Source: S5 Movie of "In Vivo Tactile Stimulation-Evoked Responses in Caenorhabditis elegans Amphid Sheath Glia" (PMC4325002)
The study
The authors touch the nose tip of living adult worms with a fine glass probe and use patch-clamp recording and calcium imaging to study the AMsh glial cell, comparing it with ASH, a touch-sensitive neuron next to it. The AMsh cell has a cell body in the head and a process that reaches the nose tip.

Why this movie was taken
It is the drug-treated condition for the AMsh cell. 200 µM amiloride, a blocker of epithelial Na+ (DEG/ENaC) channels, is in the bath. The calcium sensor GCaMP5.0 (shown in grey, brighter when calcium rises) is expressed in the AMsh cell from the vap-1 promoter. The stated stimulus is a train of nose touches: 20 µm displacement, 2 Hz, 5 s. Single panel, 60x objective, day 2 adult. A text label on the first frame gives cell, drug and stimulus. Frame interval, time of touch and scale are not given; no clock or scale bar is visible in the first and last frames.

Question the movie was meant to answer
With amiloride present, does calcium in the AMsh cell change around nose touch, and if so where and when?

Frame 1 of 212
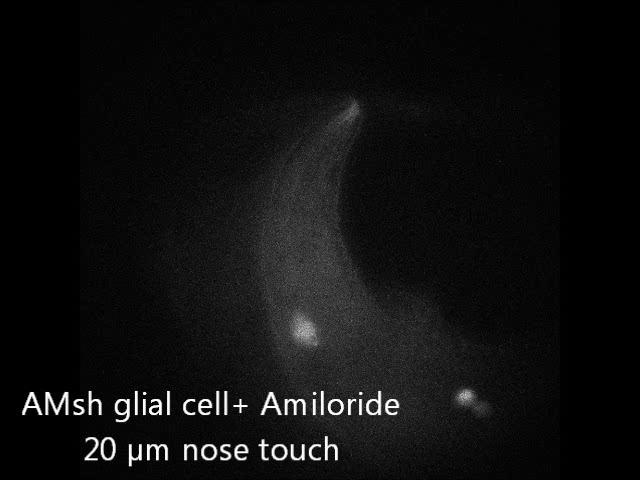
The AMsh glial cell wraps the sensory endings of the amphid, the worm's main head sense organ. Its cell body lies well back in the head, and its long process runs forward to the nose tip, where it forms a channel around neuron endings, including that of touch-sensitive ASH. The experiment asks whether this glial cell itself responds to touch. Force at the nose could open channels in the process, depolarize the cell and let calcium in directly or through voltage-gated channels, or the glia could be responding to signals from neighbouring neurons. Amiloride tests whether DEG/ENaC channels are needed, although it can block other targets too.

For now the cell appears to be at its pre-touch baseline, though the touch time is not given. GCaMP is brightest in a compact body in the head, probably the AMsh soma, and a smaller signal sits at the nose tip, where the glial ending should be. The process between them is not clearly resolved against the diffuse glow of the head. A second bright spot with a dimmer neighbour lies farther back; its identity is uncertain, and it could be another expressing cell or autofluorescence. Because brightness also depends on sensor amount, cell thickness and focus, this frame sets a reference and does not measure resting calcium.

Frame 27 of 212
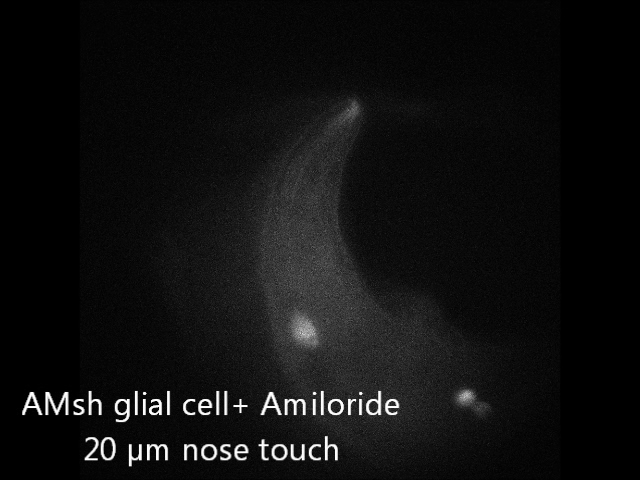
The AMsh glial cell holds a steady calcium level over this interval. GCaMP in the presumed soma keeps about the same brightness and outline apart from grain, and the signal at the nose tip neither rises nor spreads back along the head. Calcium entry and removal are therefore probably in balance, with no spontaneous transient large enough to see. Small or very local changes at the ending could still be hidden by the head's diffuse glow.

The nose tip stays in place and the head keeps its bend, so there is no sign that the probe has begun pushing. This is most likely still the pre-touch period, and the flat signal says nothing yet about whether amiloride blocks a touch response. It does provide a stable baseline, with little bleaching or focus drift, for judging a later change. The two spots farther back are also unchanged, which leaves their identity open.

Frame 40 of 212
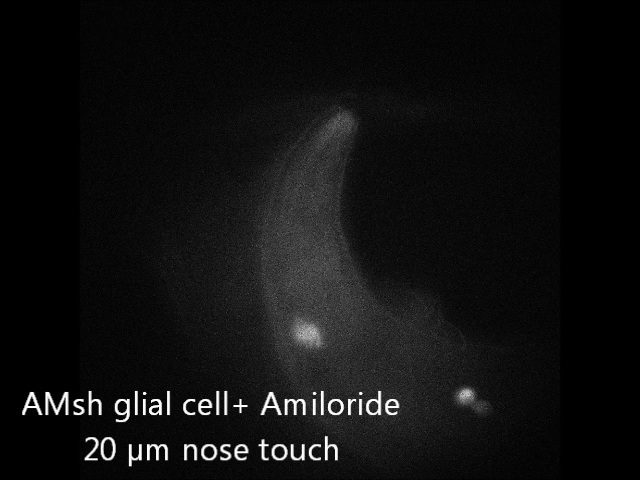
The front of the head is now being pushed back, most likely by the start of the touch stimulus, and the AMsh glial process there may already be raising its calcium while the soma is not. The nose holds still until about frame 35, then shifts backward and becomes blunter at frame 36, with further displacement at frame 40. The probe is not clearly visible, so a contraction of the worm's own head muscles remains possible. The presumed soma moves back less than the nose, so the tissue between them is probably compressed.

From frame 36, the head just behind the nose tip brightens by about 10%, and by nearly 20% at frame 40, while the middle of the head changes by only a few percent. GCaMP5.0 in the glial ending and front of the process could give this pattern. The evidence is moderate: the process is not resolved, the tip itself does not gain, and the spots farther back also brighten by about a tenth, so deformation or focus explains part of it. The soma stays within a few percent of its earlier level. In the paper's movies without amiloride, the process also brightens at touch while the soma waits, so a quiet soma now is no evidence of block.

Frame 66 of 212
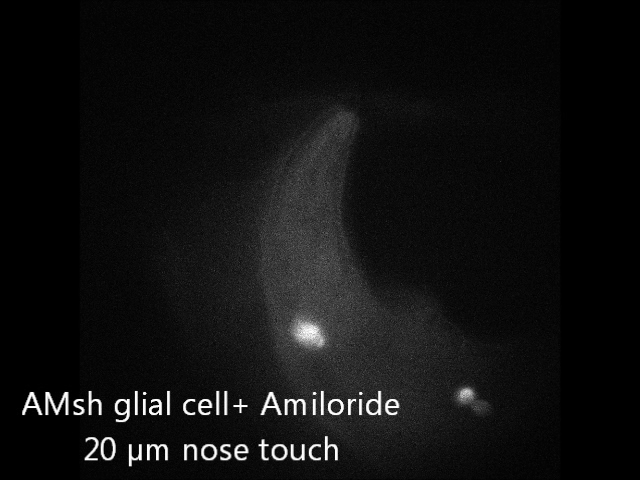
The AMsh glial cell is now raising calcium in its soma, even with amiloride in the bath. GCaMP in the presumed soma stays near its earlier level to about frame 53, is barely up at frame 57, brightens clearly by frame 61 and is well above baseline at frame 66. The soma keeps almost the same position and outline, and the spots farther back do not brighten with it, so a focus or illumination change is an unlikely explanation.

The rise begins about 20 frames after the head was first deformed. Over the same period the head behind the nose tip keeps the brightening it gained at deformation, while the tip itself fades. That order, front first and soma later, would fit a calcium signal or depolarization travelling back along the process, although no moving front can be followed here. In the paper's untreated AMsh movies the soma also lags the process, so the delay alone does not point to a drug effect. Touch-evoked AMsh calcium depends largely on the L-type calcium channel EGL-19 (PMC9247319), so voltage-gated entry is a likely contributor, with store release or signals from neighbours also possible.

If touch evoked this rise, amiloride-sensitive channels are not strictly required, though partial block remains possible.

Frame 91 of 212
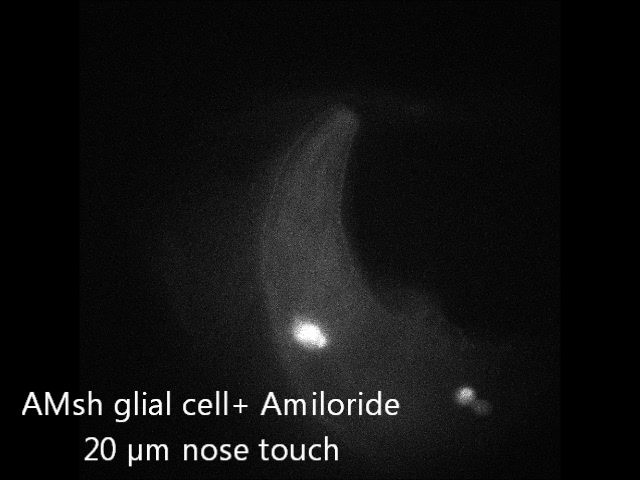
The AMsh glial cell drives its somatic calcium higher and then holds it there, so calcium is still entering or being released about as fast as pumps remove it, or is being cleared only slowly. GCaMP in the presumed soma climbs from frame 66 to about frame 79, to at least 2.3 times its pre-touch signal, and stays bright through frame 91 with no decline. Its centre has reached display white, so the true rise may be larger and small pulses could be hidden. The small lobe on the soma's rear side brightens too, suggesting that it shares the same cytoplasm, although a closely apposed second cell is possible.

The nose stays displaced and nearly still, and the spots farther back stay flat. The nose tip has dimmed, but the head just behind it remains about a fifth brighter than before deformation, so a process response may persist alongside the somatic one. A sustained somatic rise would fit voltage-gated entry or store release, perhaps both. Amiloride has clearly not abolished this rise; whether it reduces it cannot be judged from one worm.

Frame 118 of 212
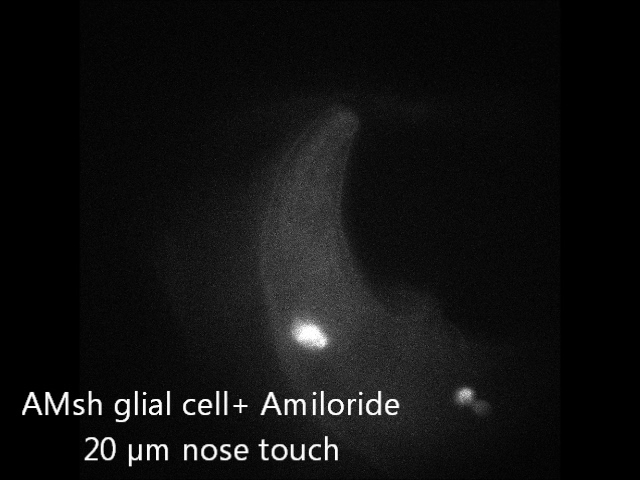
The AMsh glial cell keeps its somatic calcium raised, with no sign of recovery. GCaMP in the presumed soma changes by only about 1% between frames 91 and 118, apart from small fluctuations, and the rear lobe becomes slightly brighter. Saturation could still hide a modest fall at the centre.

Such a long plateau suggests that entry or store release continues, or that pumps clear calcium slowly; slow calcium unbinding from the sensor may add to it. The nose stays displaced without visible repeated taps, but the recorded picture changes only about once every four frames, so 2 Hz movements may be missed. Its position also does not prove that the probe is still pressing, since in the paper's ASH movie with amiloride the nose stays slightly displaced long after its movement stops. The head behind the nose tip keeps its modest extra brightness and the spots farther back stay flat. Amiloride has prevented neither the onset nor the maintenance of the somatic rise.

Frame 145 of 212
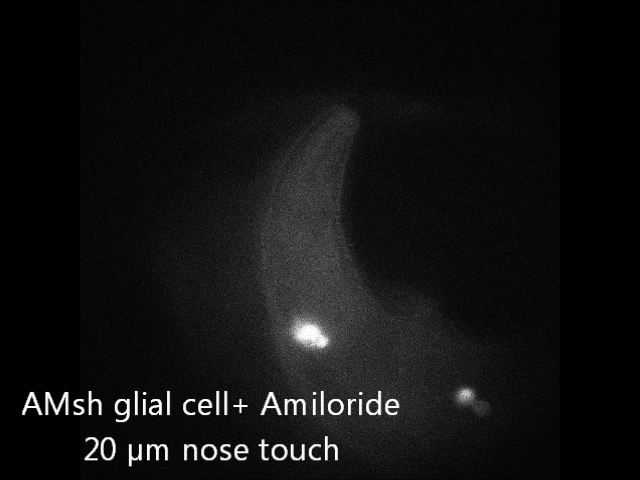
The AMsh glial cell still holds its somatic calcium high, with no recovery. GCaMP in the presumed soma stays near display white at the same overall level, and the rear lobe is slightly brighter than before. A modest fall hidden by saturation remains possible.

The rear lobe now stands out more sharply from the main body, with a notch between them. This develops gradually while the head outline also changes slightly, so a small tilt or focus shift is more likely than a local calcium change. It leaves open whether the lobe is part of the soma or a closely apposed second cell.

The nose stays close to its displaced position. Its tip remains dim, while the head just behind it keeps the modest extra brightness gained at deformation. Persistent deformation could be sustaining calcium entry, or the cell may simply clear calcium slowly. Amiloride still does not prevent the plateau.

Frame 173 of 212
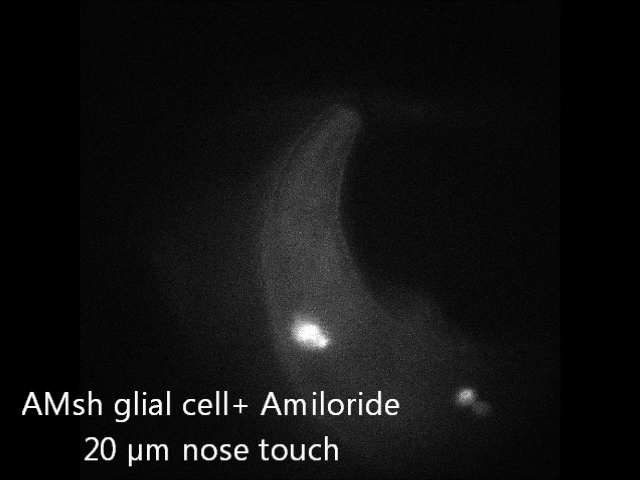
The AMsh glial cell still holds its somatic calcium high, and recovery has not visibly begun. GCaMP in the presumed soma and its rear lobe keeps the same overall brightness throughout. The fully white core of the main body has become smaller than it was near frame 100, but the brightness of the whole soma has not fallen, so a slow change of tilt or focus is as likely as a slight calcium decline. Saturation could still mask a modest fall at the centre.

The plateau has now lasted about four times as many frames as the rise from frame 57 to frame 79. Such an imbalance suggests continued calcium entry or release, or very slow clearance, rather than one brief pulse followed by rapid pumping. The nose has crept only slightly forward from its displaced position, so lasting deformation remains a possible drive. Its tip stays dim, the head behind it stays somewhat brighter than before touch, and the spots farther back do not rise, with amiloride present.

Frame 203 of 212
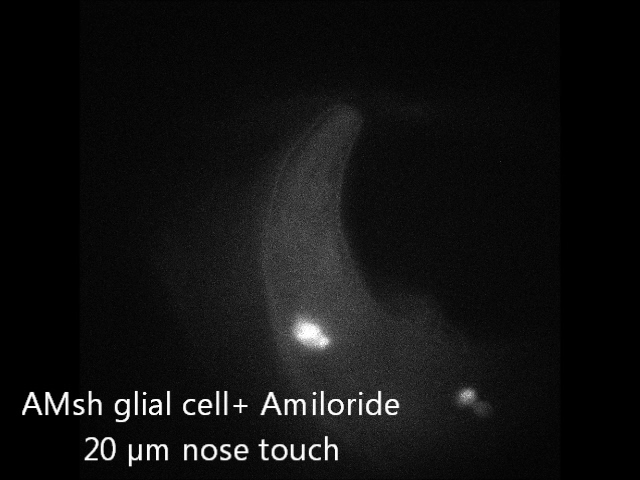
The AMsh glial cell continues to hold its somatic calcium well above the pre-touch level, with no decline that can be measured reliably. GCaMP in the presumed soma is about 2% lower at frame 203 than at frame 173, within the fluctuation from one picture to the next, and the rear lobe keeps its brightness. The white core of the main body is a little smaller, continuing a slow change, but slight tilt, a focus shift or bleaching could cause that as easily as calcium removal. Because the core is near display white, a modest true fall could still be hidden.

Entry or release therefore still roughly balances removal, or clearance is very slow. The nose remains displaced, though it has crept slightly forward since it was first pushed. Its tip stays dim, the head just behind it keeps part of its extra brightness, and the spots farther back show no rise. Any clearance is far slower than the rise was.

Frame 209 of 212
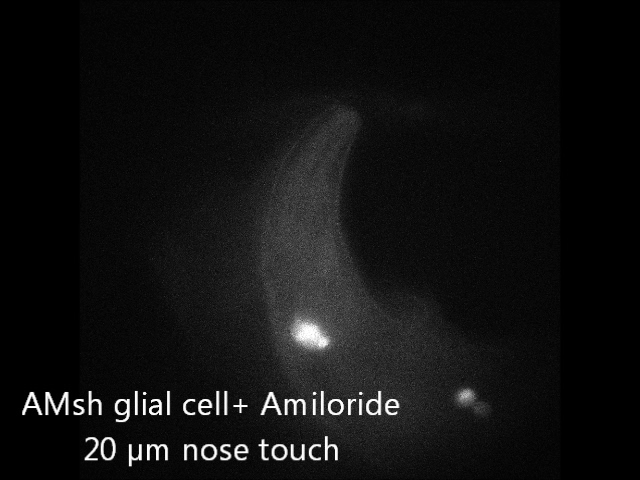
The AMsh glial cell keeps its somatic calcium at the same plateau, with neither renewed rise nor decline. GCaMP in the presumed soma stays near display white, and the small differences in the rear lobe between frames 203 and 209 are no larger than the fluctuation seen throughout the plateau. Saturation could still hide a modest change.

The head, soma and spots farther back shift only very slightly when the picture changes at frame 207, as they have done at other times, so this need not mean a muscle contraction or a change in probe pressure. The nose does not return to its starting position, and its tip stays dim. With amiloride present, the somatic rise has thus lasted almost to the end of the movie, so its full recovery cannot be judged.

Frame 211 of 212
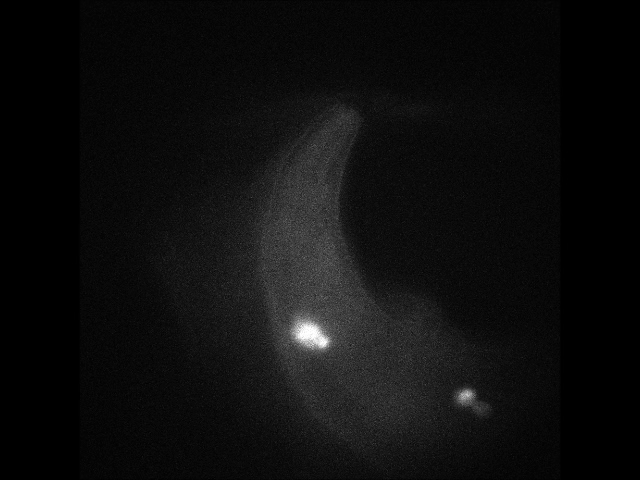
The AMsh glial cell shows no new calcium change in these last frames, and its somatic calcium remains far above the pre-touch level. GCaMP in the presumed soma stays near display white, the notch between soma and rear lobe is still visible, and the spots farther back show no matching rise.

The nose has not returned to its starting position and its tip stays dim, while the head just behind it is still brighter than before deformation. The movie therefore answers its question in part: with amiloride present, calcium clearly rises in the soma about 20 frames after the nose moves and persists to the end, and the front of the process may respond earlier, though there the signal is mixed with deformation and diffuse glow. If touch caused the rise, amiloride-sensitive DEG/ENaC channels are not essential for it. In the paper's companion movies the same drug dose leaves ASH calcium flat, which suggests that the drug can reach the amphid and that the glial rise need not follow ASH calcium, although those are different worms. Whether amiloride trims the size of the glial response cannot be measured from one saturated recording.

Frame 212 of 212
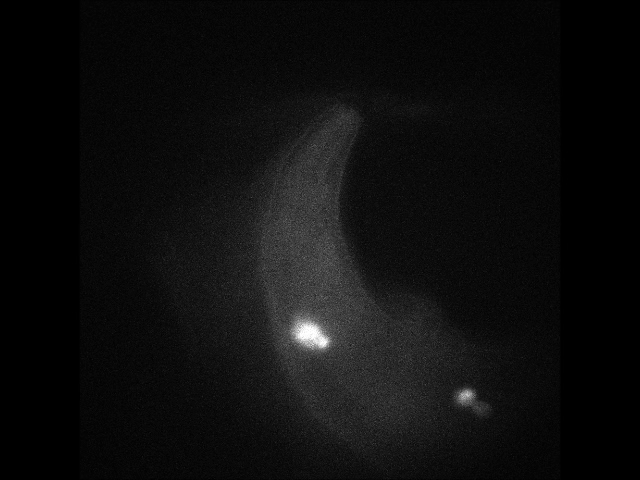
The AMsh glial cell shows no further change: GCaMP in the presumed soma and its rear lobe stays near display white, the nose ending stays dim, and the spots farther back are unchanged. Even the grain looks the same as in frame 211, so this may be a repeated frame and adds little independent evidence that the calcium is steady.

The movie therefore ends with somatic calcium still high and the nose still displaced. Without a visible return to baseline or release of the nose, it cannot tell whether lasting deformation, continued entry or store release, or slow clearance maintains the signal. Amiloride did not prevent this delayed rise, but a single worm without the untreated comparison cannot show whether the drug made it smaller or later, or prove that touch caused it.

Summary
The AMsh glial cell wraps amphid neuron endings, including that of ASH, and connects the nose tip to a cell body farther back in the head. Force at the nose could depolarize it and admit calcium, or neighbouring cells could signal to it. With amiloride present, GCaMP in the presumed soma was steady until the nose was displaced backward between about frames 35 and 40, probably by the probe. At that moment the head just behind the nose tip brightened by about 10%, then by about 20%, and stayed brighter, a possible early response of the glial process. Somatic calcium stayed near baseline until about frame 57, rose clearly by frame 61 and reached a plateau by about frame 79, at least 2.3 times the starting signal. It remained there to frame 212 with no measurable recovery; saturation could hide modest changes. The nose never returned fully to its starting position, its tip dimmed, and the spots farther back showed no rise matching the soma's. The frame interval is unknown. In related recordings with the same stimulus, images were taken once per second (PMC9247319). If that holds here, each picture lasts about four frames and the soma lags nose displacement by roughly 5 to 6 s.

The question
The movie answers this partly. With amiloride present, calcium clearly rises in the presumed AMsh soma: compare frames 31 and 53 with frames 66 and 79. The increase starts about 20 frames after nose displacement and persists through frame 212. The front of the head brightens earlier, with the displacement itself. This fits the process-first order in the paper's untreated AMsh movies, but here the process is unresolved and deformation or focus contributes, so it is suggestive only. Amiloride did not abolish the rise. If touch caused it, amiloride-sensitive channels are not essential. In the companion movies ASH calcium rises without the drug and stays flat with it, so the dose appears effective there and the glial rise need not depend on ASH calcium. Single worms, no marked touch time and a saturated soma prevent judging a partial reduction.

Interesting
1. The soma responds well after deformation begins, and probably after the process. The same order is plain in the untreated AMsh movies, where brightening starts at the nose and moves back to the soma, so the delay is likely a property of the cell and not of the drug. I am confident of the somatic lag, less so of the early process signal here. Spread of depolarization with EGL-19 entry is plausible, since *egl-19* loss weakens touch-evoked AMsh calcium (PMC9247319); store release may help. Faster confocal imaging of the process in *egl-19*, *itr-1* and *unc-68* mutants would separate these.

2. Somatic calcium remains high while the nose stays displaced. Lasting deformation may sustain entry, or clearance may be slow; residual displacement alone does not show that the probe is still pressing. Persistence is clear; the mechanism is a guess. Releasing the probe at different times, with unsaturated imaging, would test whether recovery follows release.

3. A rear lobe brightens with the soma and becomes more distinct along the plateau. It may be part of the same cell, or the soma of the opposite AMsh, since these glia form a left-right pair and both respond in the untreated 20 µm movie. I am moderately sure that both parts brighten, but unsure of the lobe's identity because tilt changes its outline. Confocal stacks with a calcium-insensitive AMsh marker would resolve it; two somata would suggest a bilateral response.

